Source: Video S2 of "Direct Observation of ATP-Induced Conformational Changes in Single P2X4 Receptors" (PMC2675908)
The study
The authors purify rat P2X4 receptors, ATP-gated cation channels, from overexpressing human 1321N1 astrocytoma cells. They image single receptors by atomic force microscopy with and without ATP, and run separate fluorescence tests of what the receptors let through a membrane.

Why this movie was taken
It is one of the functional tests, and it is cell-free. A 500 µm hole in a plastic plate holds buffer with the calcium dye fluo-3 (50 µM; green, brighter when it binds calcium) and DNA. A lipid bilayer covers the hole, and receptors are added to it from proteoliposomes. The outside buffer contains 2 mM calcium and ethidium bromide, whose red signal was recorded separately; this file shows only green. ATP (100 µM final) is added on top at 0 s. Confocal microscope, 5× objective. Single panel; printed clock runs from 5 to 420 s, about 5 s per frame. No scale bar visible.

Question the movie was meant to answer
Does the fluo-3 signal change after ATP is added, and if so where, when and how?

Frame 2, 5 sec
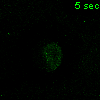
The system is a stripped-down, cell-free membrane: a lipid bilayer sealing a fluo-3-filled well, carrying purified P2X4 receptors delivered by fusing proteoliposomes. P2X4 is a trimer, and work in cells shows that ATP binding between its extracellular domains rapidly opens a central pore, letting Na⁺, K⁺ and Ca²⁺ through. With 2 mM calcium outside, presumably far less inside, and no pumps, stores or other channels, open receptors should let calcium run down its gradient into the well. Fluo-3 binds calcium with sub-micromolar affinity, so it reports the calcium that accumulates, not channel gating itself. Only receptors whose ATP sites face the outer buffer should respond.

The well lights up within 5 s of ATP, but on one side only. At 0 s the dye is invisible, as expected for mostly calcium-free fluo-3; by 5 s a little over half of the opening glows while the other side stays nearly dark. The surroundings keep their 0 s level, so a change in detector gain doesn't explain it. Calcium has probably reached the dye there, either through P2X4 opened where ATP arrived first or through a brief leak as the ATP was added. A bilayer pushed by the addition, shifting dye into the optical section, could also contribute. One frame cannot separate these.

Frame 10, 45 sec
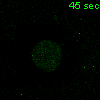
The well first spreads its early calcium signal from one side to the other, then begins to gain more. From 5 to 20 s fluo-3 fades on the side lit first and grows on the other, while its total over the opening stays within about 5%; so this phase looks like redistribution of dye already bound to calcium, with little net gain in the optical section. The disc is complete but still lopsided at 25 s and close to even by 35–45 s. The imbalance fades with a time constant of roughly 15–20 s, faster than the minute or so I'd estimate for dye diffusing across a 500 µm hole, so stirring from the ATP addition or a settling bilayer probably helped. ATP reaching P2X4 on the far side later could add to it, but wouldn't dim the first side.

From about 25 s the whole disc brightens, ending roughly 30% above its 5 s total. That is a net gain, as expected if scattered P2X4 pores are now passing calcium into a large, dye-buffered volume; a slow leak would look similar. The sharp edge and unchanged dark surroundings argue against gross bilayer rupture.

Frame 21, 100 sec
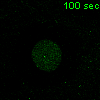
The sealed well is now accumulating calcium steadily. Fluo-3 climbs throughout, with no lag, and gains a little over a third between 45 and 100 s, far more than the 2–3% flicker between frames. The surrounding field stays flat, so the rise is not a shared brightening of the image. By about 65 s the two sides match and the glow is even from centre to rim. A slow, well-wide rise is what scattered open P2X4 channels would probably give: calcium entering at many points, mostly captured by 50 µM dye, and blurred together by diffusion and the thick optical section of a 5× objective. A slow leak could look the same.

No entry site stands out. The bright speck near the centre at 100 s resembles isolated specks outside the well, so it isn't evidence of a channel cluster. In cells, rat P2X4 currents decline over seconds to tens of seconds in sustained ATP, so whether this rise continues matters. The dark surround shows no sign of major dye loss.

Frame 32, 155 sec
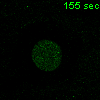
The well goes on gaining calcium, more slowly than before. Fluo-3 rises by about 16% from 100 to 155 s, a clear trend above the 2–3% flicker, at a little over half the rate of the previous interval. The field outside the well is nearly unchanged. Slower entry fits P2X4 receptors desensitizing in part, but dye that is filling up, a weaker driving force or bleaching could also flatten the curve.

The dye shows no entry front, neither a bright rim nor a spreading hotspot. Bright specks turn up in a different place each time, as noise would, rather than persisting as a receptor cluster should. A rise over minutes is plausible with receptors open: if the well is a few hundred micrometres deep, I'd guess that loading half its dye within minutes would take tens of thousands of conducting P2X4 channels. Fewer channels, or many that have desensitized, would fill it more slowly.

The sharp edge and dark surround still argue against rupture, but not against a slow leak.

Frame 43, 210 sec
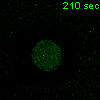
The well keeps taking up calcium at an almost unchanged rate: fluo-3 rises by about 14% from 155 to 210 s, again evenly from centre to rim. More than three minutes after ATP, entry has therefore not stopped. If P2X4 carries it, either some receptors escape desensitization or a small open fraction persists in sustained ATP. The whole-well signal cannot separate that from a slow, steady bilayer leak, since 2 mM calcium outside would load the dye either way.

How much calcium this represents stays open, because free fluo-3 is dim and the display hides the faintest signal, so the starting level is unknown. Bleaching, if present, would make the true gain larger. The field beyond the dark ring around the well begins to brighten slightly, unevenly and mostly on one side. That could be scattered light or a little escaped dye, but is far smaller than the gain in the well. The speck near the centre at 210 s is absent at 200 s, so it isn't evidence of an entry site.

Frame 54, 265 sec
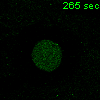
The well still gains calcium, somewhat more slowly: fluo-3 rises by about 9% between 210 and 265 s, a trend that shows over the interval although neighbouring frames differ by flicker alone. Its bright specks don't persist in one place, so no cluster of conducting receptors stands out.

More than four minutes into ATP, calcium delivery is slower than in the second minute but has not ended. Many P2X4 trimers have probably desensitized, as they do in cells under sustained ATP, leaving a smaller conducting population; a gradually saturating dye would bend the curve the same way. With fluo-3's sub-micromolar affinity and no pumps to remove calcium, the dye acts nearly as a counter of total entry, until it fills. The slope is therefore more informative than the level, though only while the dye has room left.

The well's edge stays sharp, giving no sign that the bilayer has ruptured. The field beyond the dark ring continues to brighten patchily.

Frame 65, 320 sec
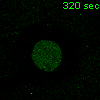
The well continues to load with calcium: fluo-3 rises by about 10% from 265 to 320 s, at a pace not distinguishable from the previous interval. The gain is spread across the whole well, with no advancing front, and specks near the rim at 275, 290 and 310 s don't persist as a receptor cluster should.

If P2X4 pores are carrying this, charge balance need not stop them. Calcium entry alone would soon charge this unclamped bilayer and oppose further influx, but P2X4 is a non-selective cation channel, so Na⁺ or K⁺ can leave through the same pores as calcium enters. That makes minutes of steady uptake possible. Its slowness probably reflects a modest number of open receptors, limited by desensitization or inward-facing ATP sites, feeding a large volume of dye. The well stays sharply bounded, so gross rupture remains unlikely, but a trickle through leaks isn't excluded.

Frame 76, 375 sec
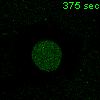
The well is still gaining calcium, though slowly: fluo-3 rises by about 7% from 320 to 375 s and is even from centre to rim. The bright spot at 375 s is absent at 365 s, so it marks no entry site.

The rate is now about 40% of that between 45 and 100 s. With no pumps or stores to clear calcium, whatever entered should stay dye-bound, so a flattening curve means that net entry has slowed, for instance because many P2X4 receptors have desensitized, or that the dye has less capacity left to report more. Without a saturating-calcium calibration, these cannot be separated, and bleaching could add to the flattening.

The sharp boundary shows no gross dye loss. A slow leak through the bilayer remains possible: as the dye fills, it too would give a decelerating rise.

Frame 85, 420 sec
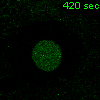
The well ends the recording still loading with calcium. From 375 to 420 s fluo-3 gains about another 5%, at the slowest pace so far but not yet level, even from centre to rim and with no lasting bright spot that would mark a receptor cluster. Its sharp edge still shows no gross dye loss.

Over the whole movie the dye responds in two stages: a one-sided jump within 5 s of ATP that spreads across the opening, then a steady, decelerating rise to about three times the 5 s level. A burst of P2X4 opening, followed by desensitization to a smaller lasting open fraction, would give this shape. So would a brief leak as the ATP was added, followed by slow entry through receptors or bilayer; the dimming of the first-lit side shows that early signal also moved sideways.

The field beyond the dark ring brightens further, mostly on one side, so some late background change cannot be ruled out. A buffer addition without ATP, a receptor-free bilayer and an ionophore calibration would separate these. This signal says nothing about ethidium entry.

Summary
Purified P2X4 trimers sit in a bilayer sealing a fluo-3-filled well, with 2 mM calcium outside and no pumps or stores. ATP should rapidly open outward-facing receptors, as it does in cells. Calcium would then run inward and stay on the dye, so fluo-3 reports accumulated entry rather than gating.

At 0 s the well is dark. By 5 s one side glows, and between 5 and 20 s that signal spreads across the opening while its total barely changes and the first-lit side dims. This is mainly redistribution, faster than I'd expect from diffusion alone, so stirring or bilayer movement probably helped.

From about 25 s the whole disc brightens continuously, reaching about three times its 5 s level by 420 s. The rate falls by roughly 60% between the second minute and the end, without a plateau. There is no lasting hotspot and, after the first minute, no lopsidedness. This fits calcium accumulating through scattered P2X4 pores, with diffusion evening it out. A slow leak would look similar. The well's edge stays sharp, so gross rupture is unlikely.

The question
Yes, fluo-3 changes after ATP. When: within 5 s, then throughout the recording. Where: in the well, first on one side, across the disc by 25 s and nearly even by 35–45 s. How: an abrupt first signal, a pause in the total until about 20 s, then a gradual, decelerating, well-wide rise. The field outside stays flat until about 155 s, while the well doubles from its 5 s level, so a drift in image brightness does not explain the rise. Calcium entering through ATP-opened P2X4 is the expected cause and fits. It is not proven here: there is only one frame at 0 s, no receptor-free or ATP-free bilayer, and no calibration. The early jump is the most ambiguous part. The movie does not address ethidium.

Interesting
1. The rise continues for seven minutes, although rat P2X4 currents in cells decline in sustained ATP (PMC5533465). A residual open fraction, slower desensitization in this bilayer, or a leak could sustain it; desensitization, filling dye or bleaching could each explain the slowing. Low to moderate confidence. Test: wash out ATP midway and see whether the slope falls; apply 5-BDBD before ATP, since it inhibits open or desensitizing P2X4 poorly (PMC9147237), beside receptor-free bilayers and a saturating-calcium endpoint.

2. The first signal is sudden and one-sided. About a third of the final level appears within 5 s, then the total pauses. ATP arriving from one side could open receptors there in a burst, or the addition could cause a brief leak or move the bilayer. In the companion recording of ethidium entry without calcium (Video S3), the signal instead rises gradually and similarly in both halves, so the sweep is not general to this assay, though it is a different ion and run. Low confidence in sequential opening. Test: inject buffer without ATP, with a calcium-insensitive dye in the well and a labelled bilayer.

3. The field beyond the dark ring brightens after about 155 s, patchily and mostly on one side. Fluo-3 escaping into 2 mM calcium would glow there, but scattered light or a changing background could do the same. The patchiness argues against a uniform gain drift. Low confidence. Test: sample the outer buffer for dye and image a stable fluorescent reference alongside.

